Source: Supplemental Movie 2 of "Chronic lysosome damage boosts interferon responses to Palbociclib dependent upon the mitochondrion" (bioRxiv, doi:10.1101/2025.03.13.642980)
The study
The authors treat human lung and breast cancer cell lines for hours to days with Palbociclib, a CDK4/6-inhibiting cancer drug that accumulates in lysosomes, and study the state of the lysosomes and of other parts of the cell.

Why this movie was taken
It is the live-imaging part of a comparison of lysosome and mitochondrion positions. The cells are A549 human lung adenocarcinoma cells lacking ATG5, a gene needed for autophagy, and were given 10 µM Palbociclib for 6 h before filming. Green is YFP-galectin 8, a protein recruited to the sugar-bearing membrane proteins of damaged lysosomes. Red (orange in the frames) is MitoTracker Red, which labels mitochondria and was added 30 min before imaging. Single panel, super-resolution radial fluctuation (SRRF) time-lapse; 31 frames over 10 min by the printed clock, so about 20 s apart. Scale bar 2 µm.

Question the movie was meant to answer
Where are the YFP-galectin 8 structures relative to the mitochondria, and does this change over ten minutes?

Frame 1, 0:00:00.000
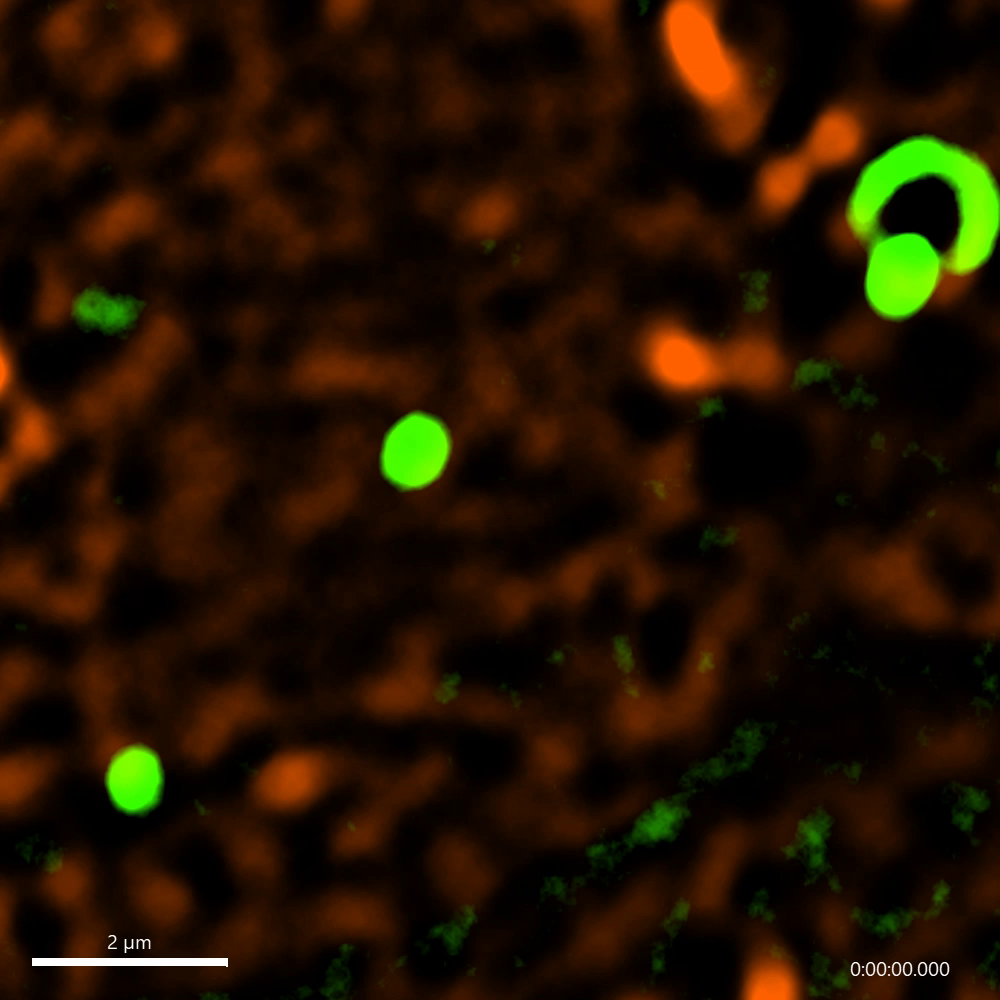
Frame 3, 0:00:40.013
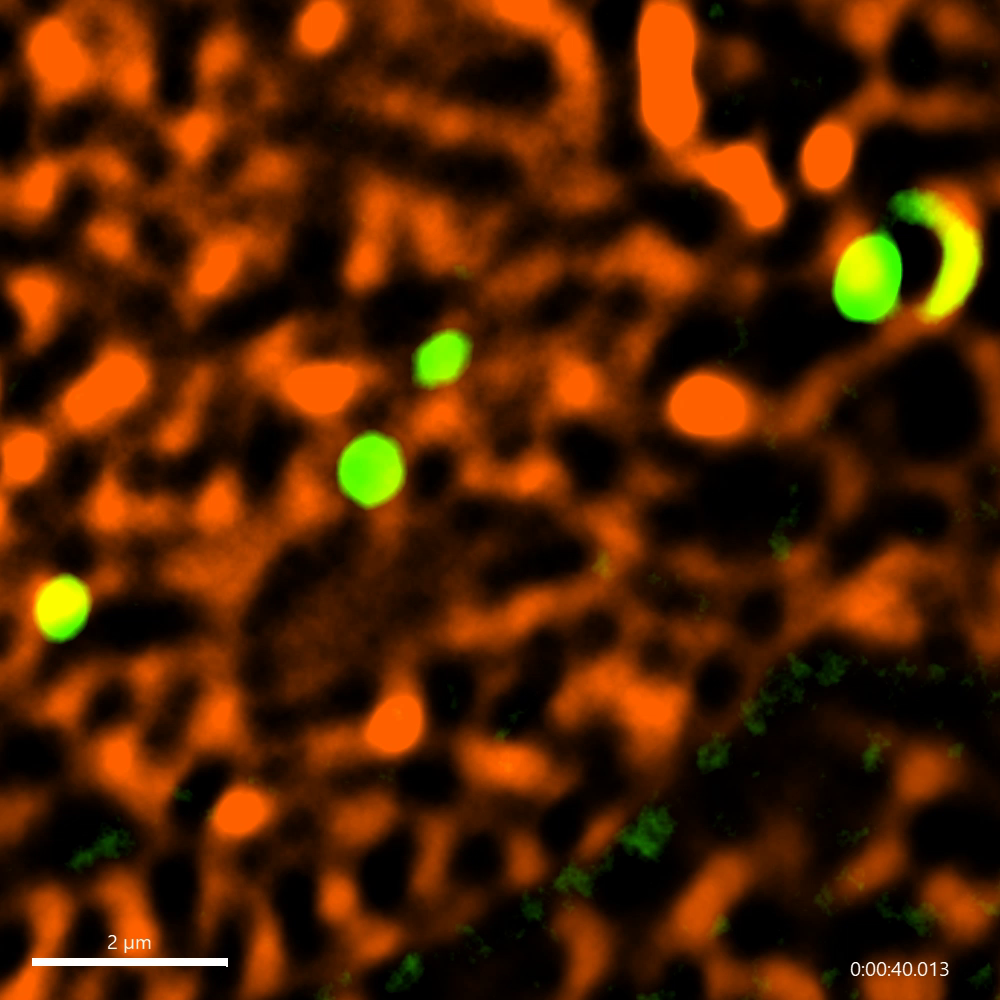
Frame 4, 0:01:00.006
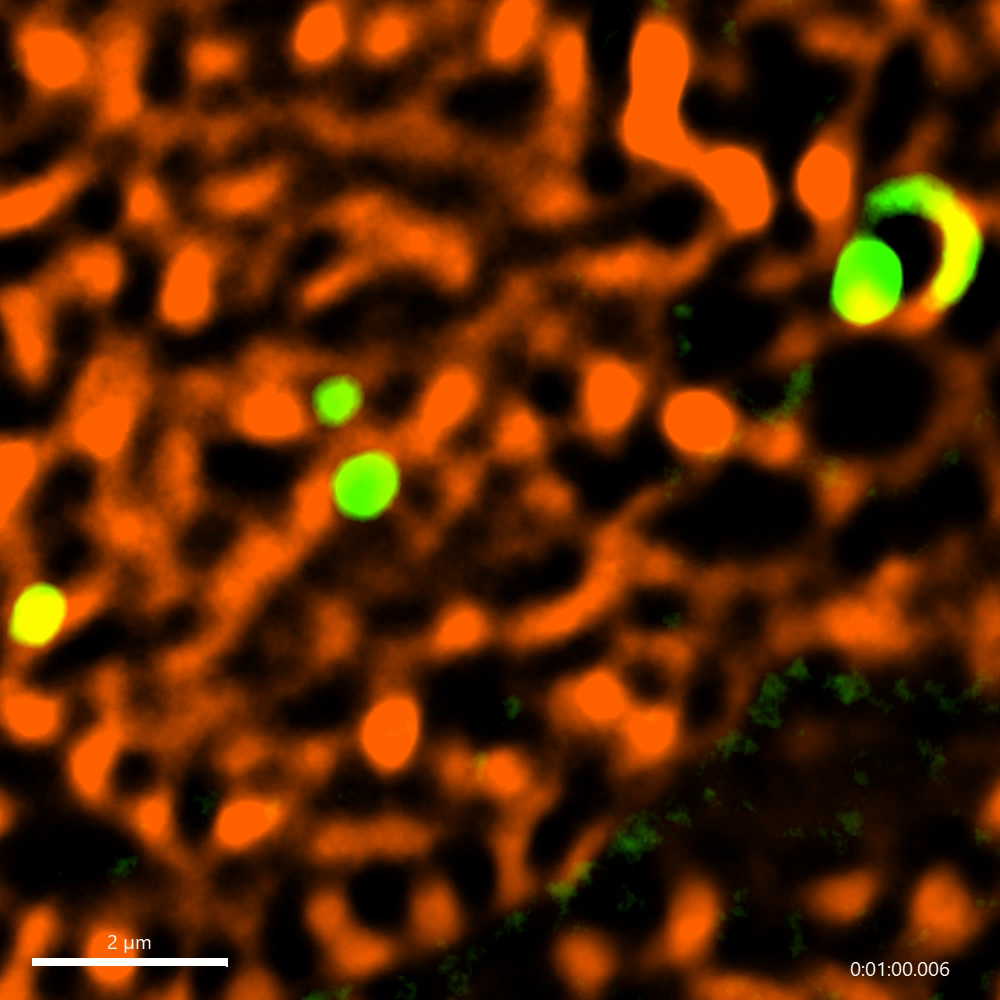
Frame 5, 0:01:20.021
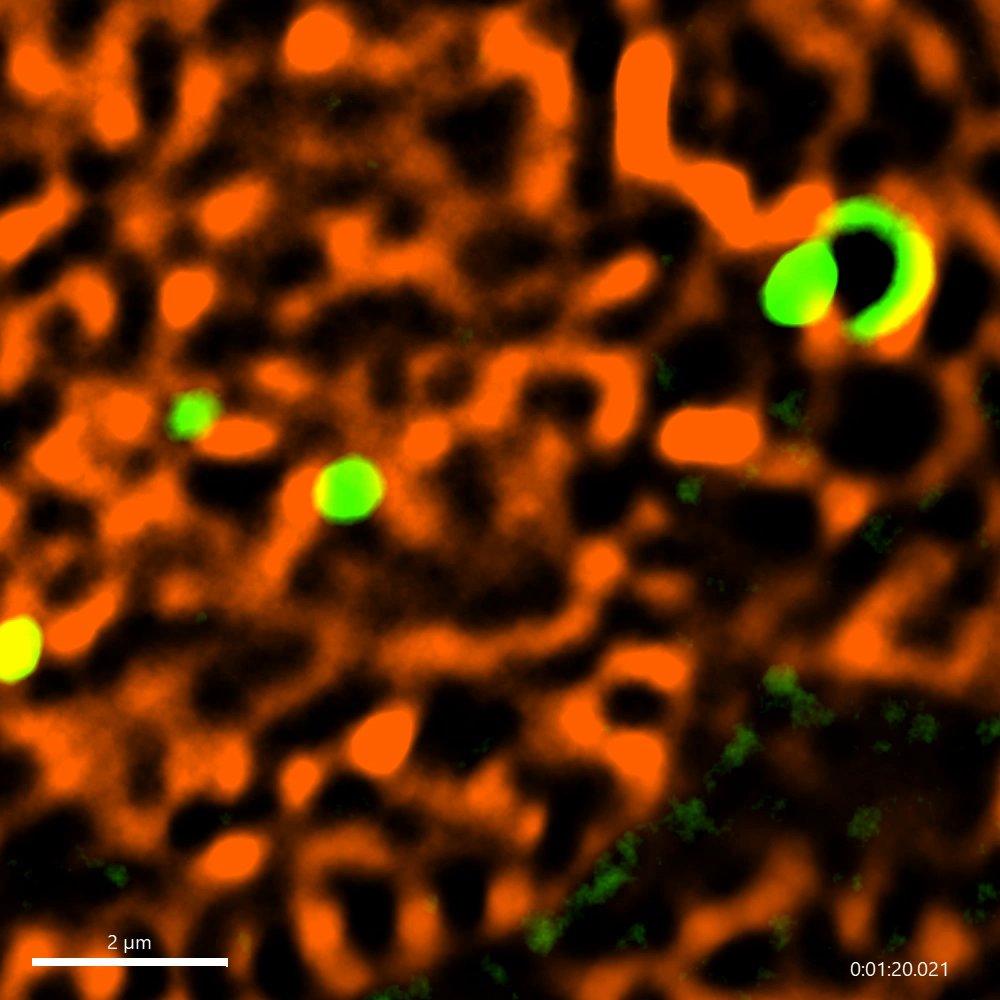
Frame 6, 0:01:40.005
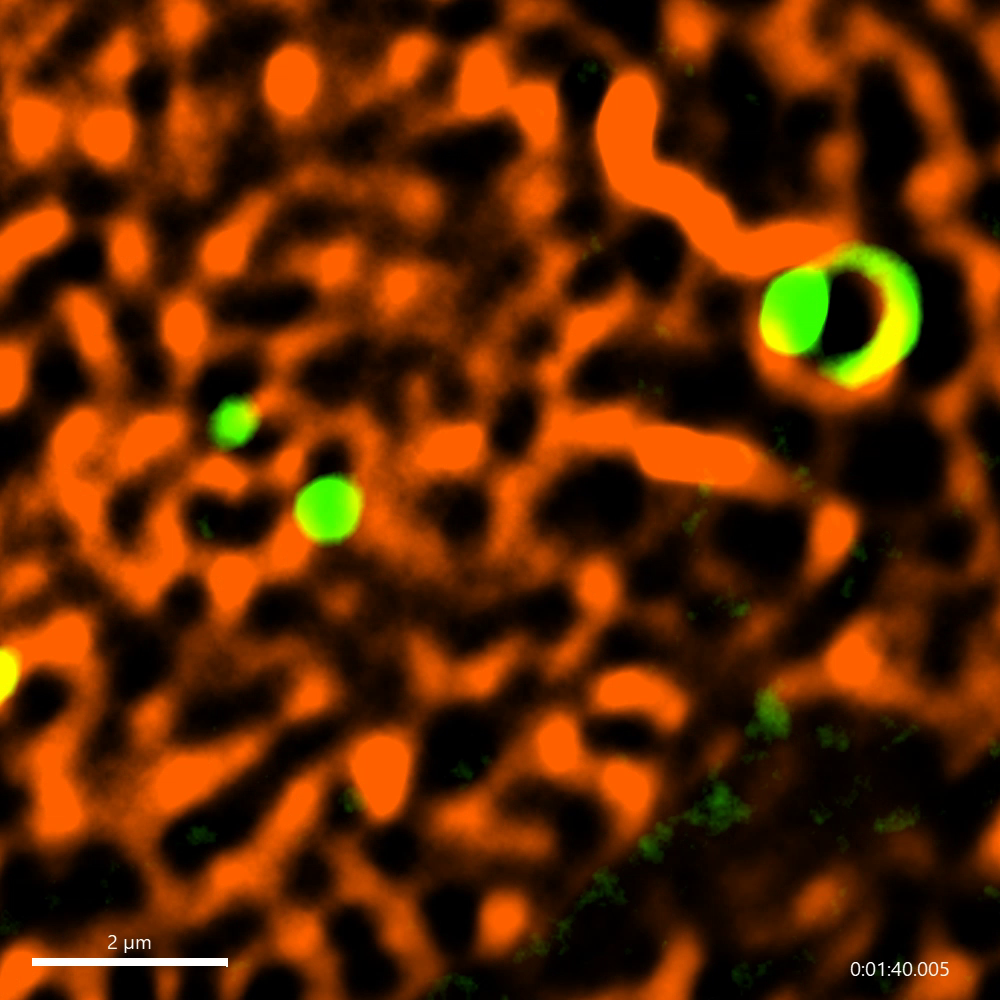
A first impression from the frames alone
The opening in the ring's galectin 8 coat keeps facing the partner through a large turn. The coat opening faces the compact lysosome at the start, when the partner is below the lumen. It still does so beside the lumen (frames 5-9), above it (frames 18-21) and beside it again (frames 23-31). Focus or tilt can thin a coat, but should not keep the opening on the partner's side. The junction may therefore be a membrane zone without accessible glycans or galectin 8, such as a tight docking interface, a bud neck or a repaired patch. A SRRF artefact that suppresses weaker signal next to a strong source would also follow the partner, and is the main rival explanation.

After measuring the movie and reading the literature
Coat opening is where its bright neighbour sits
In the one example filmed, a damaged, swollen lysosome has a horseshoe-shaped galectin 8 coat that turns together with a bright compact body for ten minutes, but the body sits in the missing part of the coat, so "the opening faces the partner" is nearly automatic; only narrow dark clefts beside the body, which image processing can exaggerate, still need explaining.

The two tests that would settle this, unsaturated raw frames and an isolated ring, could not be run. There is one such object, in one movie.

A lysosome that swells and ruptures exposes sugars that galectin 8 binds, so it can appear as a coated ring. Here the ring is a horseshoe accompanied by a compact, very bright galectin body. The first reader saw the opening keep facing that body while the pair turned, and proposed a special junction without galectin.

The turning is real. The body's bearing spans 134°, and the horseshoe points away from it within 8° in 31 of 31 frames; shuffled bearings give a mean error of 31°. The two behave as one unit.

The opening is less informative than it looks. The body does not face the opening from outside; it sits in it. Its centre lies within 10 px (0.1 µm) of the ring line in 30 of 31 frames, and it fills about 95° of arc with saturated galectin 8. Any partly covered ring would seem to open toward its cover, and the junction cannot be called galectin-free when the brightest signal lies there.

What needs explaining is a cleft of 0.2-0.35 µm on either side. Both sides fall below a fifth of ring level in only 19 of 31 frames; at least one does in 30; frame 1 has none. The clefts do not grow between frames 3 and 21 and are widest after frame 22.

I simulated SRRF on a uniform ring beside a body up to 40 times brighter. Mean output dimmed the junction to 0.3-0.8 of ring level; a coat tapering by half or more gave dark clefts. Against that, squared output darkened a uniform coat to 0.11-0.19 in some settings, the background is mostly at zero so faint coat may have been clipped, and I found no SRRF settings in the Methods.

My reading, at about 45%, is a swollen lysosome with an uneven coat and a galectin-rich body in or over its wall, with clefts exaggerated by processing. A pure artefact (30%) and out-of-plane geometry (15%) stay open. Docking, bud neck and repaired patch are untested for lack of any marker.

Neither other movie has a ring. The source prints these frames in Fig. 3G to show association with mitochondria; its model, Fig. 8, draws GAL8 on one side of the lysosome as a label. The nearest work, small bright galectin-3 remnants in cells with chloroquine-swollen lysosomes (PMC12128658), leaves little new beyond this single live example.

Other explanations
A. SRRF or display artefact on a uniform coat, about 30%. For: cleft size is near the working resolution; squared output from a uniform ring falls to 0.11-0.19 in several settings, with up to 20° below 0.2 and 63° below 0.4, and unweighted output falls to 0.21; mean output leaves up to 59° below 0.6; background is mostly at zero; MitoTracker falls to 52 at about 0.35 µm from saturated objects and recovers to 74 by 0.75 µm (may be real spacing). Against: mean output did not reach the movie's darkness without clipping, and squared output did not reach its late width (50-74° below 0.2 in most of frames 24-30).
B. Geometry, about 15%: the body lies above or below the ring's widest plane and projects onto its line, or tilt takes part of the shell out of focus. For: a single plane; clefts open and close on alternate sides as the bearing changes. Against: one patch would have to stay out of focus beside the body through the turn.
C. The first reader's special junction without galectin 8 (docking, bud neck, repaired patch), about 10%. Against: the junction is covered by saturated galectin 8; a round neighbour docked outside in the same plane should be about 75-88 px from the centre, and 0 of 31 frames has it even 20 px outside the ring line. No membrane or repair marker. A bud set into the wall remains possible.
D. Gap and body moving independently: not supported in 0 of 31 frames, but the test is weak because the body occupies the gap.

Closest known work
Nearest: PMC12128658 (opened in part): chloroquine-swollen lysosomes in cells lacking ATG16L1, small bright galectin-3 puncta read as collapsed remnants, ~1 µm LC3/LAMP1 puncta close to swollen vacuoles, uneven TECPR1 on vacuole membranes. Same: lysosome-swelling weak base, autophagy defect, compact galectin bodies with swollen vacuoles. Differs: galectin-3; nothing on an incomplete galectin coat turning with a partner. PMC10686833 (opened in part): G3BP1 granule forms a one-sided plug on GAL3-positive vesicles; differs: the plug is G3BP1, here the body itself carries galectin 8. PMC8629118 (opened in part): galectin 8 on fragmented Salmonella vacuole membrane; differs: bacteria, fixed cells. PMC13542199 (opened in part): galectin-3 condensates from damaged lysosomes, a possible kind of body. PMC10703683 (opened in part): SRRF can have artefacts and lacks linearity. PMC4990649 (abstract only): original SRRF. Left as new: at most one live example of a horseshoe coat and bright body turning as a unit.

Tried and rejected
Permanent two-sided clefts: rejected, 19 of 31 frames at 0.2 of ring level, none in frame 1. Simple dimming as the cause of late widening: not established. Steady widening: rejected, no growth over frames 3-21. Uniform ring with mean SRRF: does not reach the movie's darkness; squared output partly does; black clipping is possible, so this rival is weakened, not rejected. Rows of checks with 0.065 µm pixels have a rounding error in pixel size; those of a check seemed to give large gaps in uniform rings and are not used; repeated at exactly 0.06 µm in a check. Isolated ring as control: none in any movie.

